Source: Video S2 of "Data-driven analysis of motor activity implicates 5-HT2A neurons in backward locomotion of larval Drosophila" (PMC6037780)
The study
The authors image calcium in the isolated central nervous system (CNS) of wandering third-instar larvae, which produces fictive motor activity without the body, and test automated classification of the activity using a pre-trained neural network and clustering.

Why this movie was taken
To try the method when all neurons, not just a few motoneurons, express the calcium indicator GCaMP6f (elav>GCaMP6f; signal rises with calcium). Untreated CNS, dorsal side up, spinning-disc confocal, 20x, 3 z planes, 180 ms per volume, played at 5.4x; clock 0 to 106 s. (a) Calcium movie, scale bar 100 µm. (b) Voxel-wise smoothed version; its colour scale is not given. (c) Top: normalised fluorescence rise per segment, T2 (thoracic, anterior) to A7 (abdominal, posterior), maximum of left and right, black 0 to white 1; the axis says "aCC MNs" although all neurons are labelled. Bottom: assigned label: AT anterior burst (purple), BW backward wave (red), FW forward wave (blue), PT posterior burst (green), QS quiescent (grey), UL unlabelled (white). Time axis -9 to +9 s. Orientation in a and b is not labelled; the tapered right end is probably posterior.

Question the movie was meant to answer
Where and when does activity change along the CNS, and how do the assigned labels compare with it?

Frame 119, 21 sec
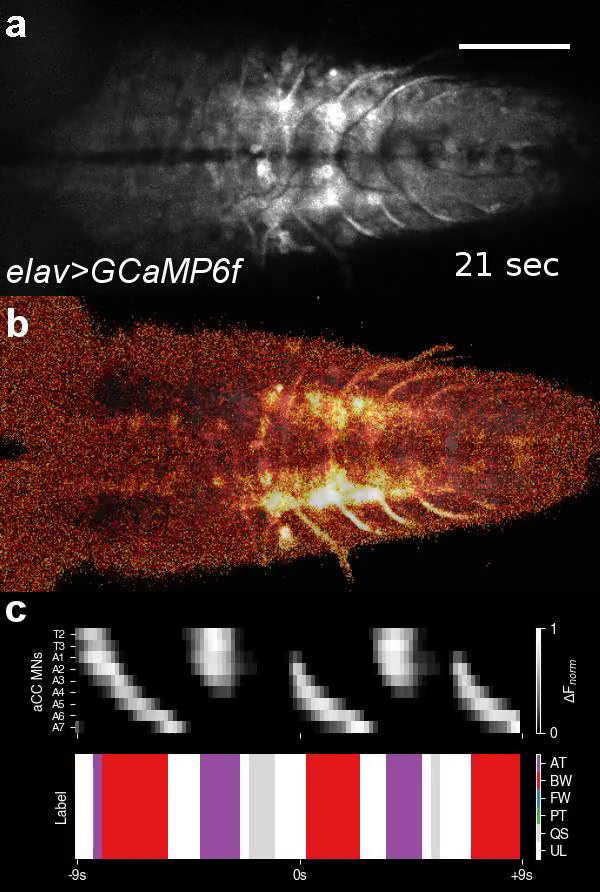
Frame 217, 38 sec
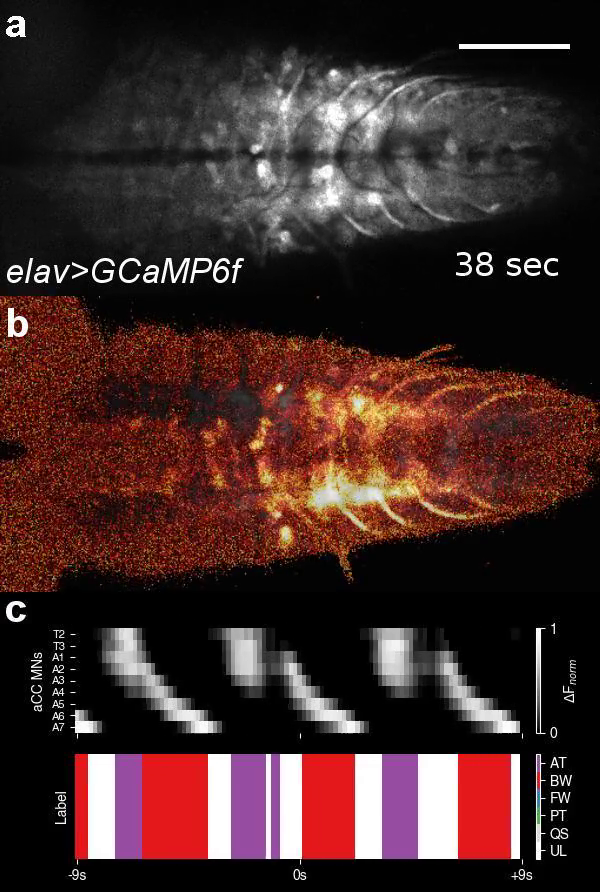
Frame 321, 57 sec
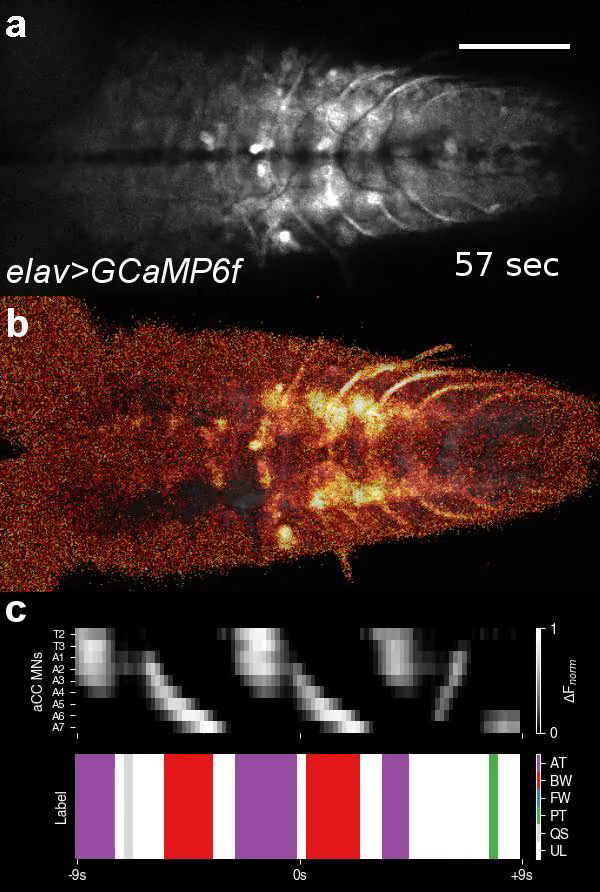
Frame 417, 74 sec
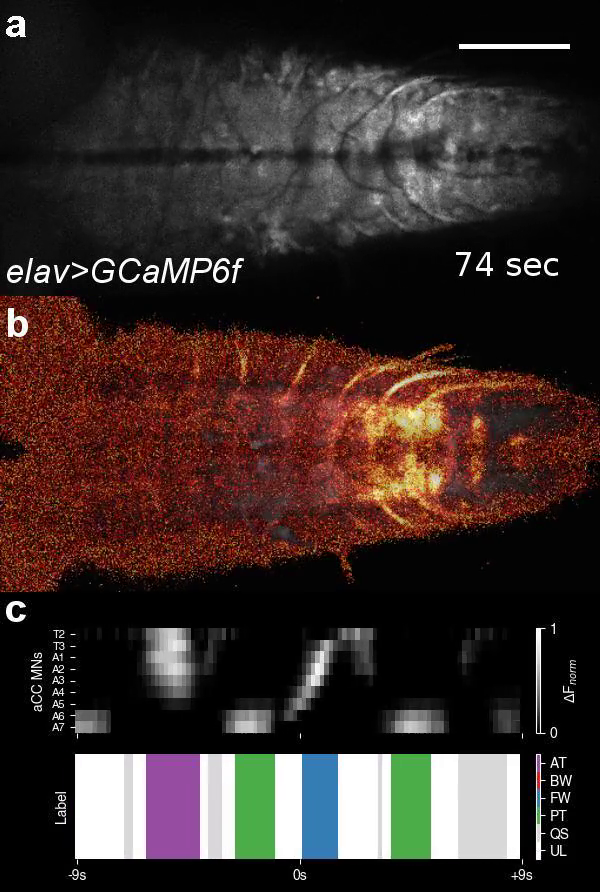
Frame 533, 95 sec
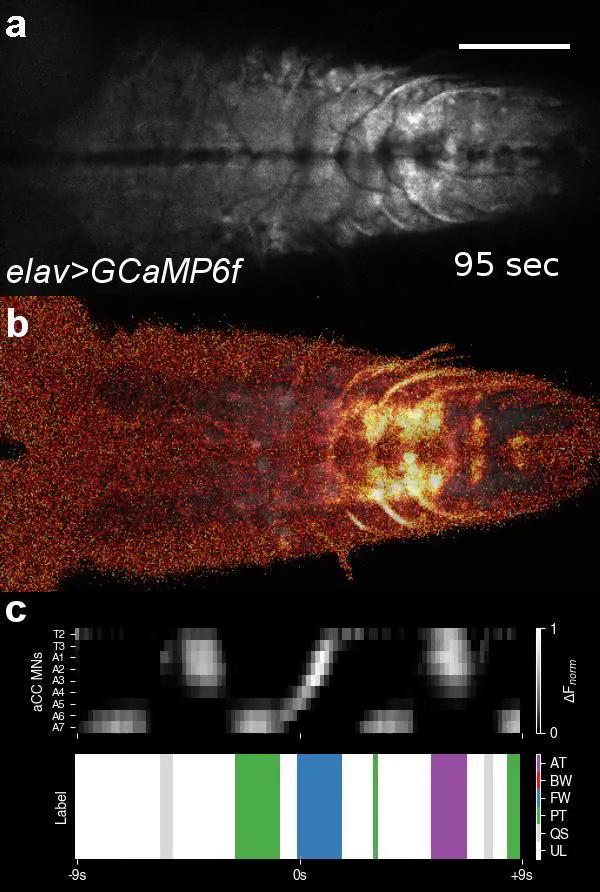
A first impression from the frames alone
The A6-A7 rhythm runs at about 5-6 s straight through the direction switch; forward waves appear on every second posterior cycle. Seen: reading the trace and kymograph roughly, A7 peaks near clock 12, 16, 23, 30, 35, 40, 47, 54 and 59 as the end of backward waves. A6-A7 then fire near 66, 73, 79, 83 (faint), 88, 93, 99 and 104, and the look-ahead adds about 110. The intervals stay mostly 4-7 s, with no obvious pause or reset at clock 60-65. From about clock 76 anterior activation also recurs about every 5 s, alternating between forward-wave arrival and an anterior burst (about 76, 81, 86, 91, 97, 101). Inference: the slower forward rhythm may not be a slower clock. Anterior and posterior poles may keep alternating at nearly the old period while a wave crosses only on every second alternation. This reframes the summary's statement that forward waves simply recur more slowly. The notes treat posterior bursts as new events after the switch and do not link them to the earlier A7 rhythm.

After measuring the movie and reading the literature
Tail bursts keep pace when wave direction switches
In one isolated fly-larva nerve cord the tail end fires about every 6 seconds both before and after activity waves switch from backward to forward, with two tail bursts in each of four forward-wave cycles, but other recordings in the same paper speak against a fixed two-to-one rule and against a tail clock that always runs undisturbed through the switch.

First, what fails or is missing: the idea that one tail clock runs through the switch rests on one switch, where a random phase would look this continuous about one time in six. A clock fitted to the backward part is 3.6 s out by the ninth later event. The needed repeat across many switching cords cannot be run on these files.

The larval nerve cord makes backward waves, which end in the tail segments, and forward waves, which begin there, as well as bursts confined to either end. What is seen is solid for this cord. A7 fires every 6.05 ± 0.88 s during backward waves, 6.5 s across the switch, and 5.58 ± 0.99 s afterwards. Automatic peaks in the raw tip signal give 6.01 and 5.50 s. In 4 of 4 complete forward cycles there are exactly two posterior bursts, one after a wave and one before the next, with an anterior event between. The strictest threshold gives 3 of 4, because one burst, at 83.3 s, is less distinct. The first of five forward waves has no A7 burst of its own, and strict alternation of the ends is not improbable by chance (p = 0.38).

The tail events before and after the switch are not the same. Backward-wave arrivals sweep through a strong A6 into A7; later bursts sit in the tip. Their maps correlate at 0.80-0.84 across kinds and 0.98-0.99 within kinds (which replaces). The paper's own map for this experiment places burst-dominated voxels behind backward-dominated voxels in 3 of 3 cords.

Other cords narrow the claim. Fig. S1d shows a second cord with two posterior bursts per forward cycle, in 3 of 3 cycles, but by eye its A7 interval falls from about 10 s to about 4 s at the switch. At least 4 of 8 control cords in Fig. S7a have forward trains with about one burst per wave, though the image is coarse. Movies S1, S3 and S8 cannot test it cleanly.

Most likely the bursts are forward waves that start and fail, alternating with complete ones. That cause is inferred. The source paper reports the strong FW to PT transition and FW-PT-FW chains. The nearest paper opened, PMC12088524, treats bursts inside forward trains as deletions that advance the next cycle, and describes see-sawing between the ends; that advance is not clear here. What remains new is small: a similar tail interval on both sides of one switch, with a 2:1 train in one cord. Phase analysis of the switching cords behind Fig. S7a would settle it.

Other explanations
1. One pacemaker or see-saw runs through the switch and forward waves cross on every second swing (first reader). For: 6.05, 6.5, 5.58 s. Against: one switch; a random phase lands within 0.5 s in about 16% of cases; extrapolated clock drifts to -3.6 s; different maps; Fig. S1d A7 intervals about 10, 10, then 4 s at the switch, then about 8 s (by eye); about 1:1 trains in at least 4 of 8 control cords. About 8% as a general rule, 20% for this cord.
2. Rebound chain, each event triggering the other pole after 2-4 s. For: latencies 2.2 ± 0.4, 3.3 ± 0.7, 2.9 ± 0.7, 2.4 ± 0.5 s. This could be the mechanism of the best explanation; the movie cannot separate them.
3. Normalisation, look-ahead or left/right-maximum artefact. Against: raw panel a shows the bursts on both sides. Under 5%.
4. Counting effect: without 83.3 s, 2:1 holds in 3 of 4 cycles. About 10%.

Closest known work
Nearest: PMC12088524 (passages opened), PLoS Biol 2025. Posterior bursts inside forward bouts are treated as wave deletions; the A8 cycle after one shortens (31 sequences, 15 cords), read as reset; 'see-sawing' of anterior and posterior bursts is described. Same: bursts interleaved with forward waves, alternation between ends, tail period measured. Differs: I found no regular 2:1 train or tail period followed across a backward-to-forward switch; its reset result opposes a clock that runs on.
PMC4637366 (passages opened), 2015: forward waves repeat every 8.1 s, backward more often; 23% of posterior synchronous events are not followed by a wave.
PMC9018013 (passages opened), 2022: separate anterior and posterior rhythm modules; posterior bursts called aborted waves.
PMC6037780 (source): transition chain, Fig. S1d.
Left as new: only the similar tail interval on both sides of one switch, with 2:1 in 4 of 4 cycles.

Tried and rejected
Tests the claim needs, and their results:
- Period change: none detected, low power.
- Phase reset: +0.5 s at the switch is uninformative (16% by chance); clock extrapolation fails later, -3.6 s by the ninth event.
- Ratio: 4 of 4 cycles at three thresholds, 3 of 4 at the strictest.
- Alternation shuffle: p = 0.38.
- Same event before and after: maps say no.
- Repeat in many switching cords: cannot be run on the data available. Fig. S1d and S7a read by eye only; S7a is too coarse and saturated to rule out faint second bursts.
- Causal test: not possible.
Withdrawn: map correlations in a check (clock text inside the region), replaced by a check.

